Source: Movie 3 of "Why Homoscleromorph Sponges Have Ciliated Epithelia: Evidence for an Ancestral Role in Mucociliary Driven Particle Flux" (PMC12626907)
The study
The authors ask what the cilia on the outer epithelium of the homoscleromorph sponge Oscarella sp. do. They film these cilia and compare them with cilia of other invertebrates: an anemone tentacle, clam gill, freshwater sponge choanocyte chambers, a tunicate branchial basket, a brachiopod lophophore and a placozoan.

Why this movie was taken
It is part of the comparison of ciliary behaviour between tissues. It joins clips of different live animals one after another. The first is the placozoan Trichoplax H2 (scale bar 20 µm); the last is the lophophore of the brachiopod Terebratalia transversa (scale bar 10 µm). Whether other species appear between them is not known from the information available. Transmitted light, greyscale, no fluorescent marker and no drug treatment mentioned; contrast was enhanced. White arrows mark cilia chosen by the authors. High-speed camera, 100 or 500 frames per second; the rate for each clip is not given. The printed clock is in seconds and may restart with each clip. Many frames in the file are repeats.

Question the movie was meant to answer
How do the cilia marked by arrows behave over time, compared with any other cilia visible nearby?

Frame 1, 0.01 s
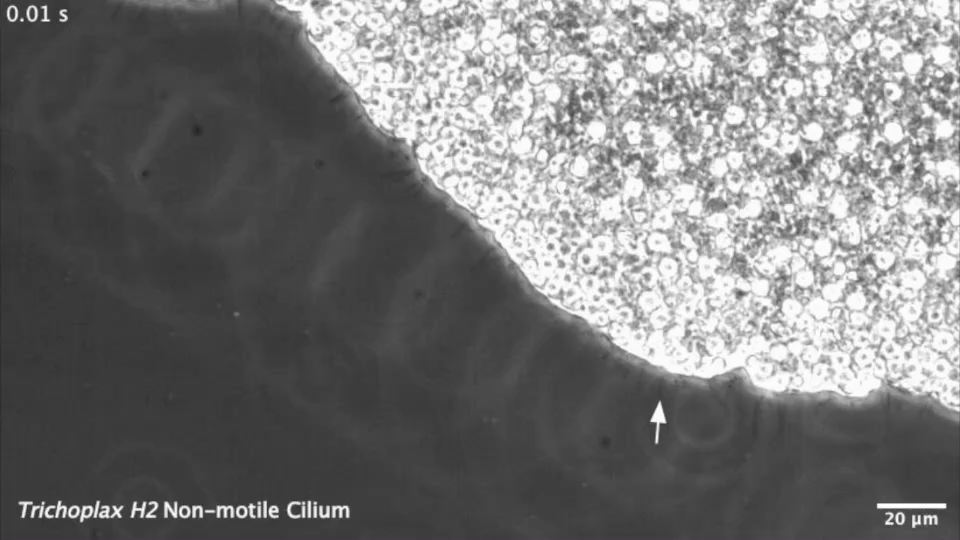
The animal is a placozoan, a flat disc without nerves or muscles, built from two epithelia with fibre cells sandwiched between them. In Trichoplax, most epithelial cells of both layers are known to carry a single cilium. The cilia of the lower epithelium beat against the substrate and carry the animal along as it glides and feeds, while gland and lipophil cells among them secrete. What cilia at the rim and on the upper epithelium do is less settled. A beating cilium needs dynein to slide its axonemal microtubules; one that stays still could instead sense flow, touch or chemicals. This clip asks which behaviour the arrowed cilium shows, and the authors already label it non-motile.

Here the body margin lies against open water, and the rim cells extend fine, sparse, hair-like cilia outward, including a faint one near the arrow. Inside the rim, small ring-like profiles a few micrometres wide, many with a dark centre, are probably individual epithelial cells. Deeper in, the larger refractile bodies are probably lipid-rich inclusions such as shiny spheres. The intact, densely packed tissue gives no sign of damage. One frame cannot show whether any cilium beats, so stillness remains the authors' claim until later frames test it.

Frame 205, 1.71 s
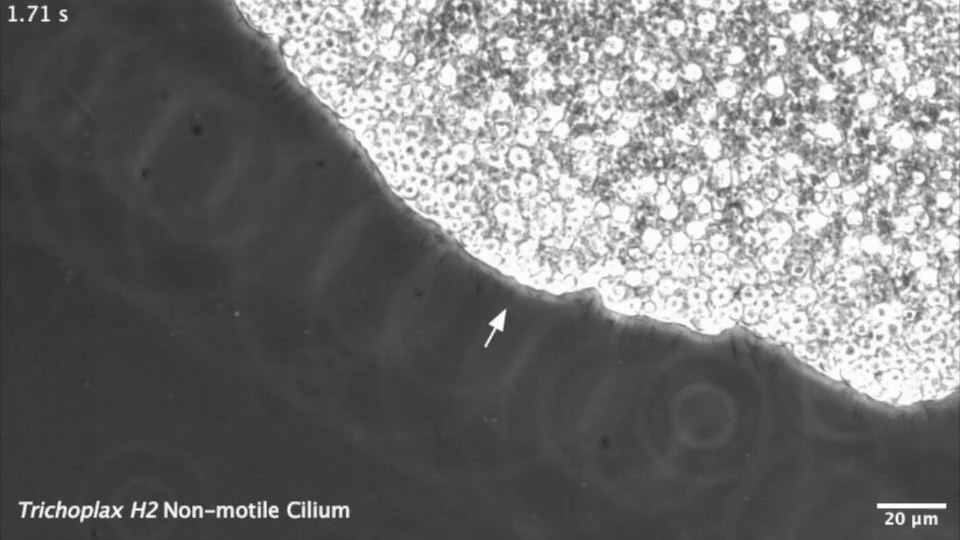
The animal glides and turns while its tissue slowly changes shape. The two notches in its margin travel roughly 45 to 48 µm in 1.7 s and stay about 43 to 44 µm apart, while the cells behind them move at a steady 26 µm/s or so and rotate by about 7°. The disc is not quite rigid: over the same time the tissue in view lengthens by about 4% and narrows by about 4%, with its area unchanged, so cells shift past one another a little. Trichoplax without food is known to glide, rotate and change shape while its lower cilia beat continuously [PMC4558020]. Uneven ciliary thrust could stretch and turn the sheet, and contraction could help; those lower cilia are not resolved here. Water flow or a moved stage could add to the travel, but a moved stage could not deform or turn the tissue.

The authors' arrow follows the same stretch of rim beside the notch. Near its tip a short, faint cilium keeps its place on the margin to within about 1 µm at most moments until about 1.25 s, then is harder to see. Cilia on either side, including those at the notch, appear, tilt and vanish from one 0.025 s sample to the next, which suggests they beat. That contrast supports the authors' label, though small movements of so faint a cilium would be missed.

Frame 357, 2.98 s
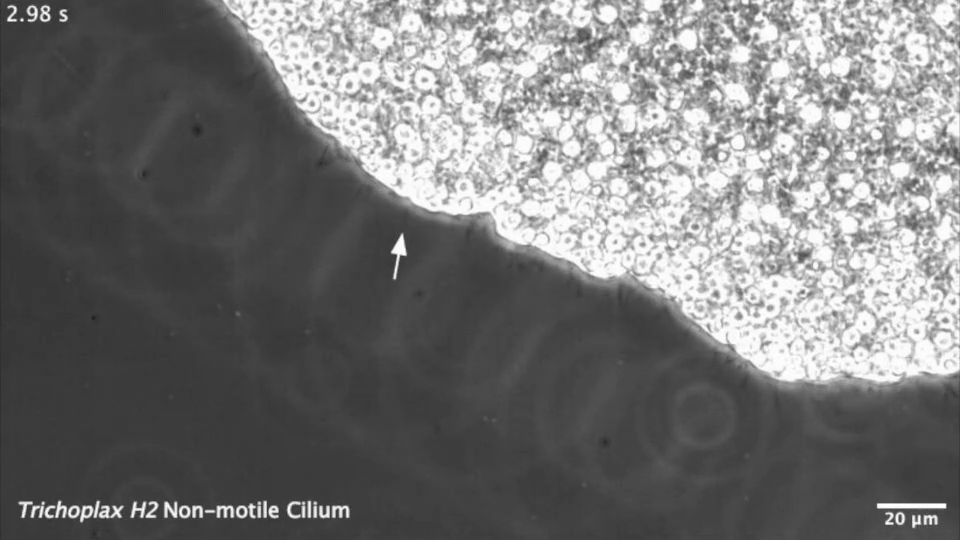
The placozoan keeps gliding, and the rim in view is a side edge, slightly trailing: it slides mostly along its own line while withdrawing a little from the open water. The notches move another 36 to 38 µm in 1.27 s, about 30 µm/s. The tissue turns a further 6° or so, at about 5° per second against 4° on average before. It also goes on deforming: by 2.9 s the cells in view have been stretched by about 6% since the start along the direction of travel and narrowed by about 5% across it, again at constant area. The line between the notches turns by about 9°, more than the tissue behind it, as such a shear would produce. Lower cilia that pull harder in some places than others could do this; contraction across the disc by epithelial or fibre cells is an alternative that the movie cannot exclude.

The arrow stays with the same rim stretch, and the faint cilium at its tip keeps its position to within about 1 µm in most samples. Beside it and at the notch, fine cilia stand upright, lean and disappear, recurring roughly every 0.15 to 0.2 s, so rim neighbours probably beat at about 5 to 7 times per second. This supports a non-motile cilium among motile ones, but faintness leaves small movements untested.

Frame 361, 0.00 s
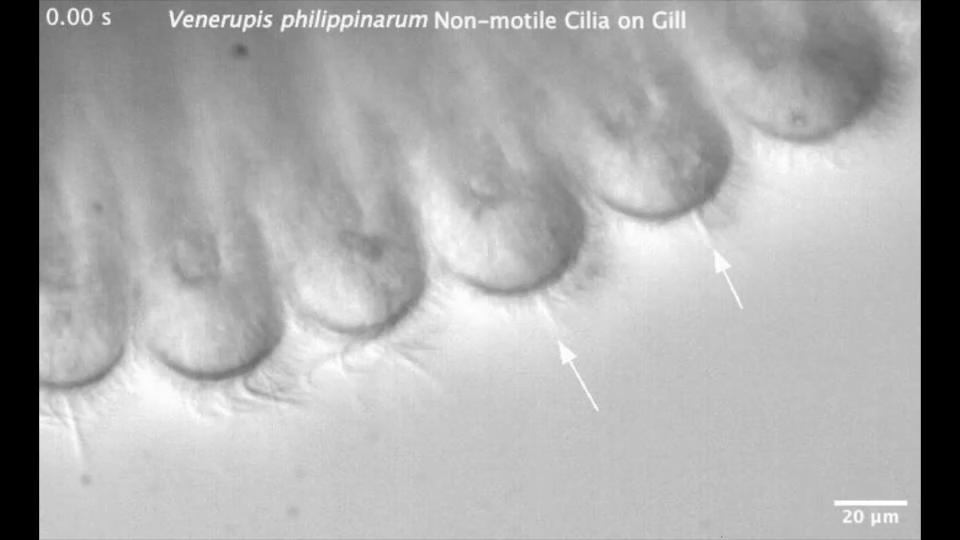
The movie now turns to a different animal, the clam *Venerupis philippinarum*, so nothing here continues the placozoan's movement. Its gill is a row of filaments, seen here as rounded ends about 35 to 40 µm across, each covered by ciliated epithelium. In bivalve gills generally, lateral cilia pump water between filaments, laterofrontal cilia help capture particles, and frontal cilia carry the catch along the filament.

Here, short fine cilia fringe the filament ends, and longer curved or bundled ones sweep out between and below some of them. The two arrowed structures instead project straight outward for roughly 10 µm or more, and a similar straight one stands on the leftmost filament. Each may be a single cilium or a tight tuft. A stiff projection beyond the beating fringe could sense flow or contact, but that is a guess. The curved shapes suggest beating, yet one moment cannot show it; non-motility is still the authors' label.

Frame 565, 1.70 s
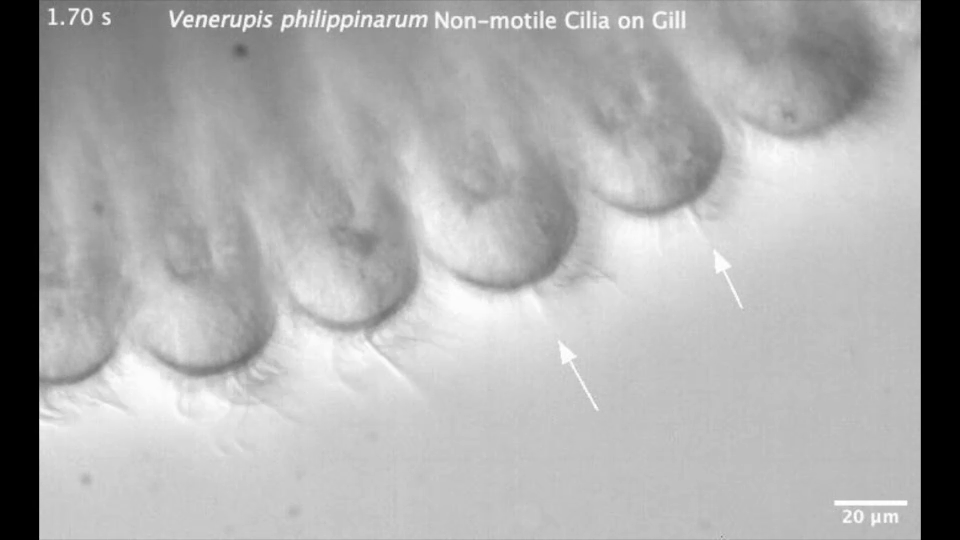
The gill shows two ciliary behaviours side by side: some cilia bend and sweep repeatedly, while the arrowed projections hold their pose. Below the third filament, long cilia or bundles curl into hooks and loops, then swing out nearly straight for almost 20 µm; those on the two filaments to its left do the same. The outstretched shape returns about every 0.09 s, a rhythm near 11 beats per second, unless beats faster than 20 per second are being undersampled at 0.025 s. Such regular, large bending is probably dynein-driven, since passing water alone should also sway the arrowed projections.

Both arrowed projections stay straight at nearly the same angle in every sample, shifting only about 2 to 3 µm along with the filaments. Motile cilia sweep right beside and sometimes across them at the same rhythm without visibly bending them. This supports the authors' non-motile label. They may be stiffer bundles or lack active dynein; sensing remains a guess.

The straight projection I likened to them on the leftmost filament changes its angle and shape, so it was probably a motile cilium or tuft caught mid-stroke.

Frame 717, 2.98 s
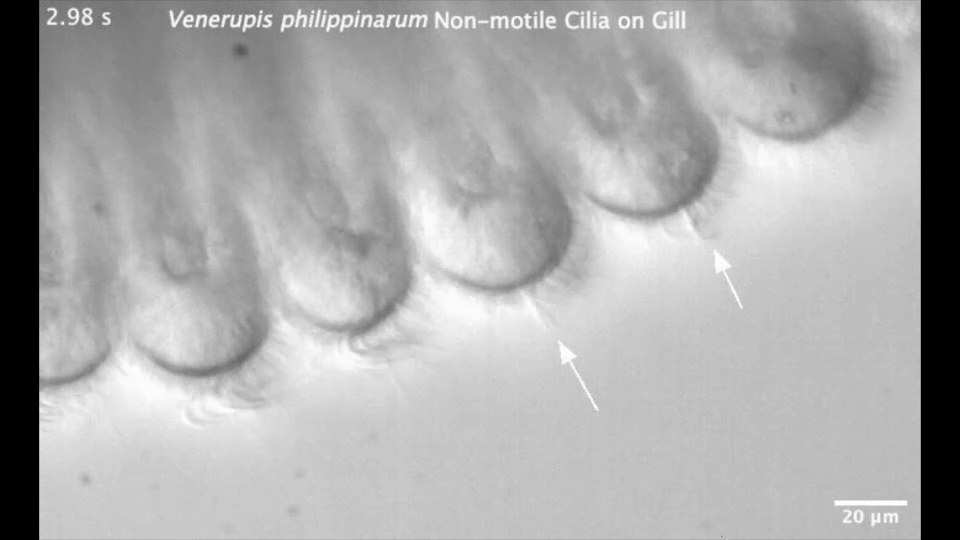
The gill keeps the same division of labour for another 1.3 s: motile cilia go on bending while the two arrowed projections hold their angle. Below the third filament, a long cilium or bundle reaches out almost straight, others fold into hooks and flat loops, and by the end those in view lie curled close to the epithelium. At one moment a straight bundle and a hooked one stand side by side, so neighbours are not all in the same beat phase. The rhythm shows no sign of slowing.

The fourth filament offers a closer comparison: cilia on its flank change from a sweeping bundle to shorter bristles, at a rhythm near 10 to 11 per second like the others, while the nearby arrowed projection stays straight. Both arrowed projections move by only about 1 µm with their filaments, and changes in their visible length are probably focus or motile cilia passing in front of them. Differing behaviour on one filament argues against general ciliary arrest or poor tissue condition, and suggests distinct cilium types or local control of dynein.

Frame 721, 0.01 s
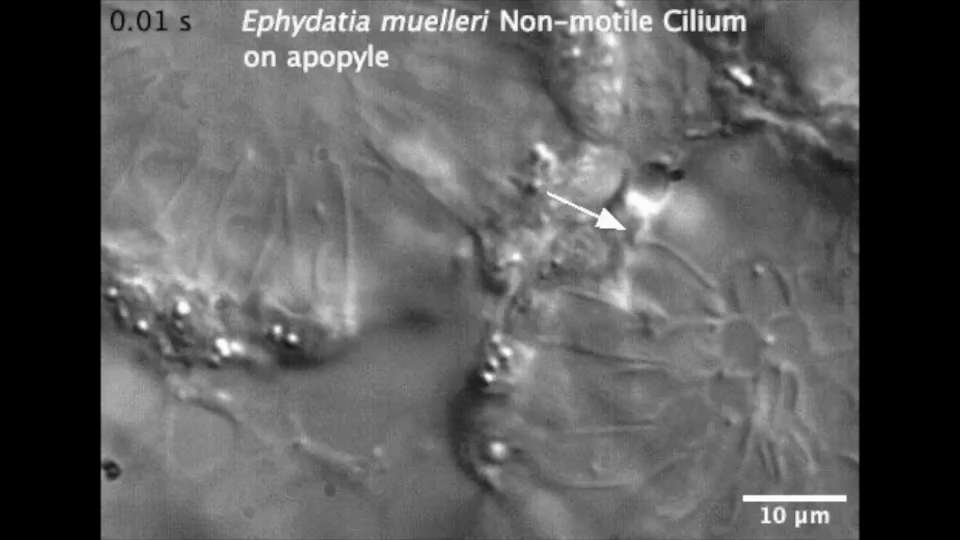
The movie now turns to the freshwater sponge *Ephydatia muelleri*, so nothing here continues the clam gill. Sponges pump with choanocytes, whose beating flagella draw water through a collar of microvilli that traps food. The water then leaves each chamber through the apopyle, an opening bordered by specialised cells.

At least two choanocyte groups, probably separate chambers, are in view. In one, wavy filaments about 15 µm long rise side by side from a granular cell layer; in the other, filaments extend inward from the wall. Most are probably flagella, though some edges may be collars. Their differing curves fit waves caught at different phases, but one moment cannot show beating. Rounded outlines about 4 to 5 µm wide may be choanocytes or collars seen end-on.

The arrow marks the border of the second group, where a gently curved filament, about 9 to 10 µm long, leaves the tissue. Its place in the outflow would suit flow sensing, as proposed for non-motile cilia in the *Ephydatia* osculum, but that role is a guess. Its stillness remains the authors' label for now.

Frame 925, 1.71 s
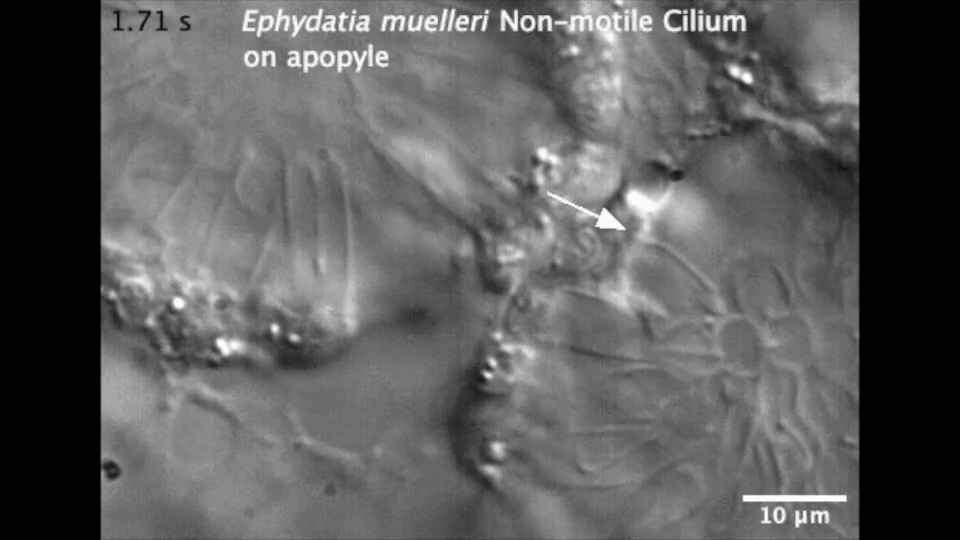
The sponge's choanocytes appear to keep pumping, while the arrowed apopyle cilium holds its pose. In both chambers, many flagella take a different shape from one 0.025 s sample to the next: in one, wavy filaments become straighter while a neighbour bends over near its tip; in the other, nearly straight filaments give way to curves and loops. Because the cell layers barely move, these changes probably reflect dynein-driven waves rather than tissue motion. Several flagella seem to repeat about every 0.1 s, and others faster, so they do not share one beat. The true rate may be higher: choanocyte flagella of this species have been measured at 26 ± 9 beats per second [PMC11962469], which sampling at this interval could make look slower. Wave direction remains unclear for the same reason.

The arrowed cilium keeps the same gentle arc and attachment, with no swing over 1.7 s. This supports the authors' label. Beating flagella within about 10 to 20 µm make general ciliary arrest unlikely. The apopyle cilium may lack active dynein or be stiffer; its unchanged arc could also reflect steady flow, but the frames do not test whether it senses flow.

The rounded outlines deeper in this chamber largely stay put, fitting collars or cells seen end-on rather than drifting particles.

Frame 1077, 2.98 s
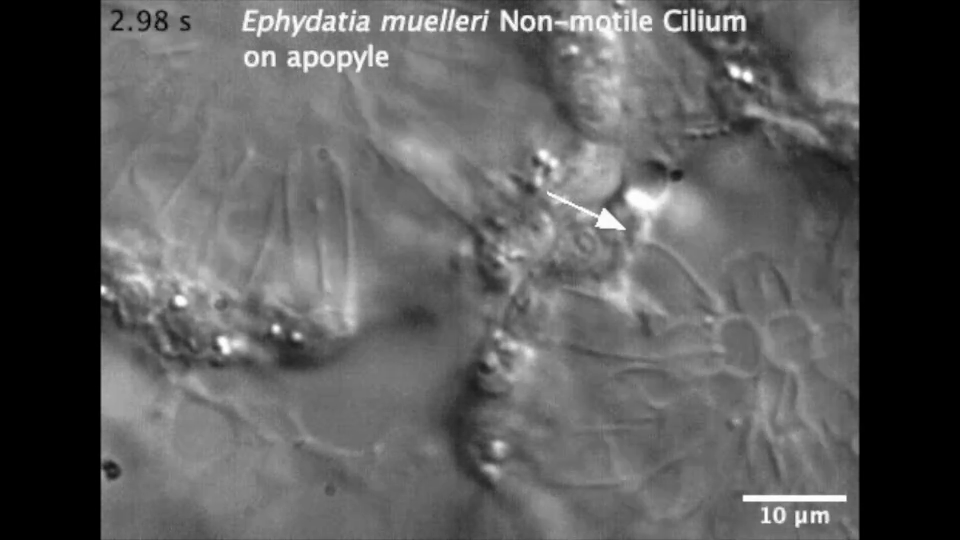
The sponge chambers keep their contrast for another 1.3 s: choanocyte flagella change shape while the arrowed apopyle cilium holds one gentle arc. In the arrowed chamber, curves and loops near the wall form, flatten and disappear from moment to moment, and in the other chamber a hooked filament is straighter by the end. These changes still fit dynein-driven waves, which recur many times a second, too fast for this sampling to fix the rate.

The arrowed cilium shows no swing at any sampled moment, and shifts slowly by no more than about 0.5 µm, strengthening the authors' label. Its far end appears to meet the cluster of rounded outlines, so contact might restrain it, though simple overlap in depth is equally possible.

Two earlier readings need narrowing: the central rounded outlines persist but adjoining ones change shape, so some may be bending flagella or shifting collars; and a nearly straight filament reaching inward from the wall barely changes, so not every filament here is visibly beating. It may be a collar edge or a quiet flagellum.

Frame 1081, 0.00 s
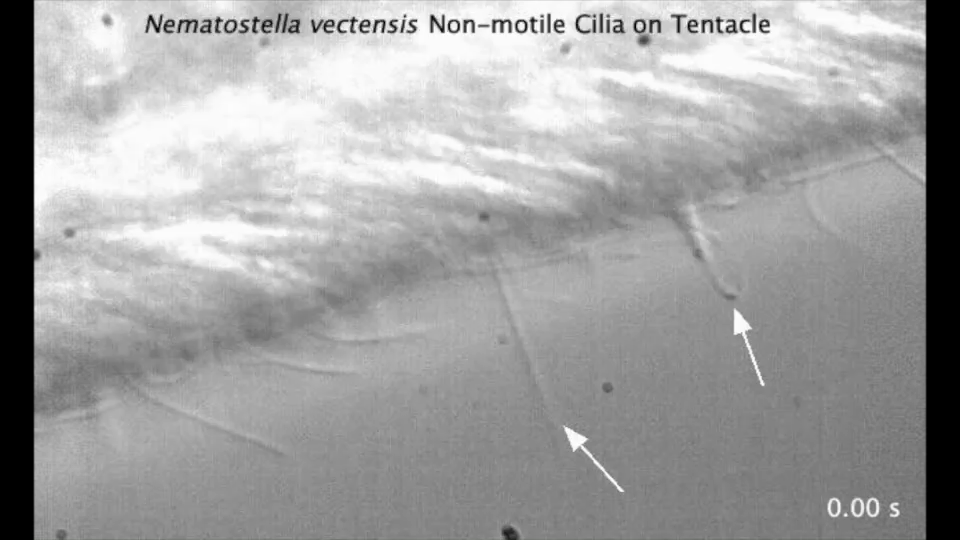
The movie now turns to a tentacle of the sea anemone *Nematostella vectensis*, so nothing here continues the sponge. The ectoderm of anemone tentacles is known to mix cells with motile cilia, which move water and mucus over the surface, with stinging cells and sensory cells. The elongate streaks running obliquely to the surface are probably tall ectodermal cells or their stinging capsules.

The two arrowed structures look different from each other: one is long, thin and nearly straight, while the other is about half as long, thicker and bent at its tip. The thick one may be a cilium bundled with stereovilli, as in anemone hair cells that detect touch and vibration, but a tight tuft or a discharged thread is also possible. Several unmarked cilia lean along the tentacle in a similar direction, which could be a shared beat phase or passive bending in flow. One moment cannot separate these, so non-motility is again the authors' label.

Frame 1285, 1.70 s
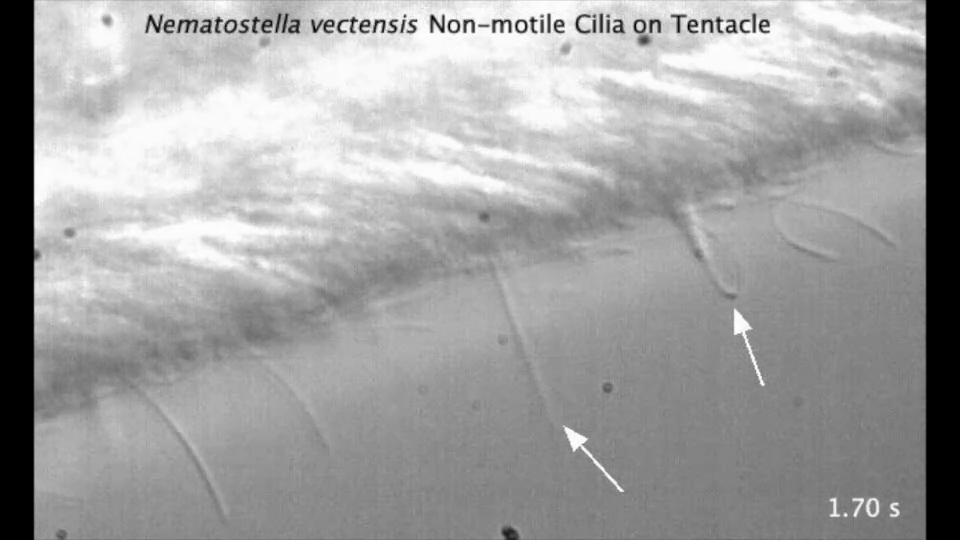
The tentacle ectoderm bears actively bending cilia, and one of the two arrowed structures is briefly moved among them. Just beyond the thick arrowed structure, motile cilia lie almost flat along the surface, fold into a hook and arch far out, and neighbours there are not in the same phase. On the far side of the long arrowed cilium, a motile cilium works in separate strokes: it bends at its base at about 0.25 to 0.43 s, leans almost still for nearly 1 s, then at 1.38 s curls back out of view and returns erect and outstretched by about 1.6 s. This argues against my earlier suggestion of one shared phase or passive bending, and fits dynein-driven but intermittent beating.

The long cilium keeps its angle and near-straight shape, supporting the authors' label. The thick shaft carries a fine strand that loops back toward its base. For most of the time both keep their pose, but at about 1.15 to 1.30 s the loop closes and the shaft straightens and tilts toward the long cilium; by 1.35 s the loop springs open wider than before and then settles. A fine moving strand lies against the shaft as this happens, and a motile cilium swings away on its other side afterward, so contact or local flow probably pushed it. Active bending is not excluded. A slender cilium with stiffer stereovilli, as in anemone hair cells [PMC8846589], would fit, but neither sensing nor cell type is shown.

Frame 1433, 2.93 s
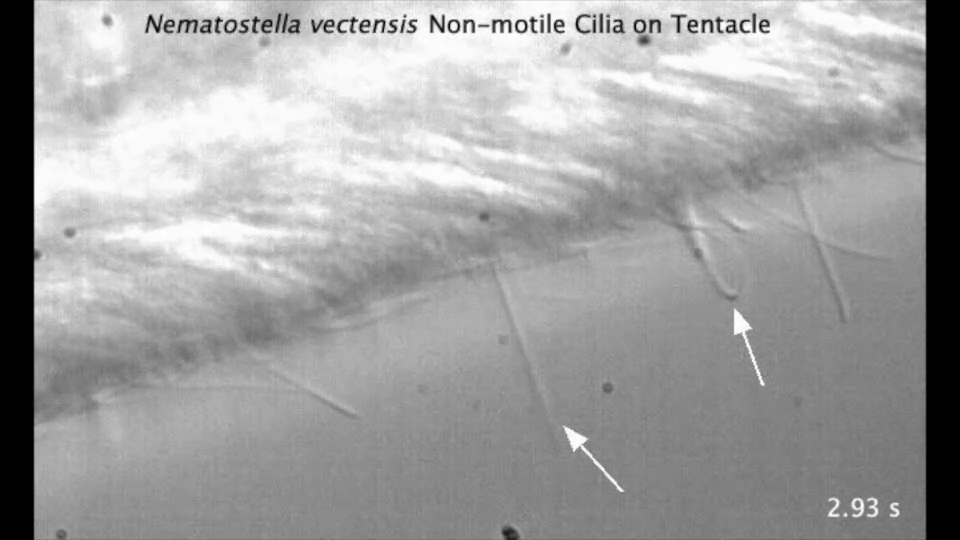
The tentacle keeps both ciliary behaviours for another 1.2 s: motile cilia keep changing shape while the two arrowed structures hold their poses. Beyond the thick arrowed shaft, a hooked cilium gives way to ones lying nearly flat; later one extends with a curled tip, and finally an almost straight, outstretched cilium crosses a leaning neighbour. On the other side of the long arrowed cilium, one motile cilium sinks slowly from outstretched to leaning over about 0.4 s, makes one brief bend near its base at about 2.2 s, then settles nearly flat by 2.9 s, while the next stays leaning. Samples 0.025 s apart follow this lowering step by step, so it is a real slow movement between strokes. Here motile cilia pause and move intermittently instead of beating without a break.

The long arrowed cilium shows no clear swing or bend. At the end, a thin cilium appears to cross the thick shaft near its base, and a short projection beside it tilts outward, yet the shaft does not deflect. The crossing may be at another depth. Since the same shaft tilted briefly at about 1.2 s, it is not immovable, only steady for this stretch. Its fine loop persists with small changes in width, so the strand is probably flexible but not beating visibly.

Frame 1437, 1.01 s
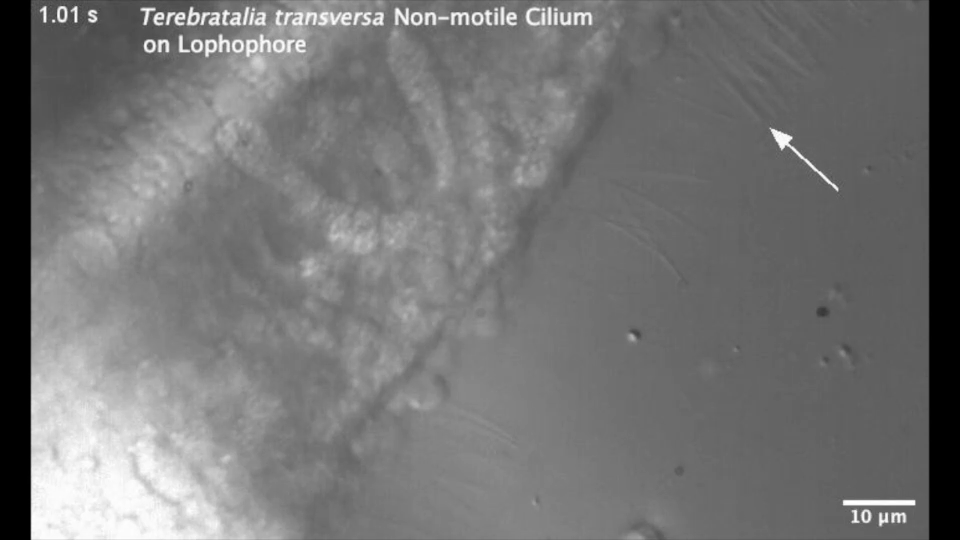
The movie now turns to the lophophore of the brachiopod *Terebratalia transversa*, so nothing here continues the anemone. In the anemone's last 0.02 s, the lying cilium beyond the thick shaft straightened and swung slightly outward while both arrowed structures held still: a motile cilium caught partway through its movement.

Brachiopod tentacles generally bear single-ciliated cells. Lateral cilia drive the feeding current and frontal cilia move captured food, while laterofrontal cilia in brachiopods have been described as stiff, and proposed to work as a sieve or as particle sensors that trigger reversal of lateral beating. Here, sparse cilia roughly 15 µm long stand off the granular tissue. The arrowed one is nearly straight within a loose group pointing in a similar direction; others farther along the edge are curved. It could be laterofrontal, but its cell row cannot be identified. The curves suggest beating, yet one moment cannot show it, so non-motility remains the authors' label. Small rounded bulges on the edge may be swollen cells or secretion.

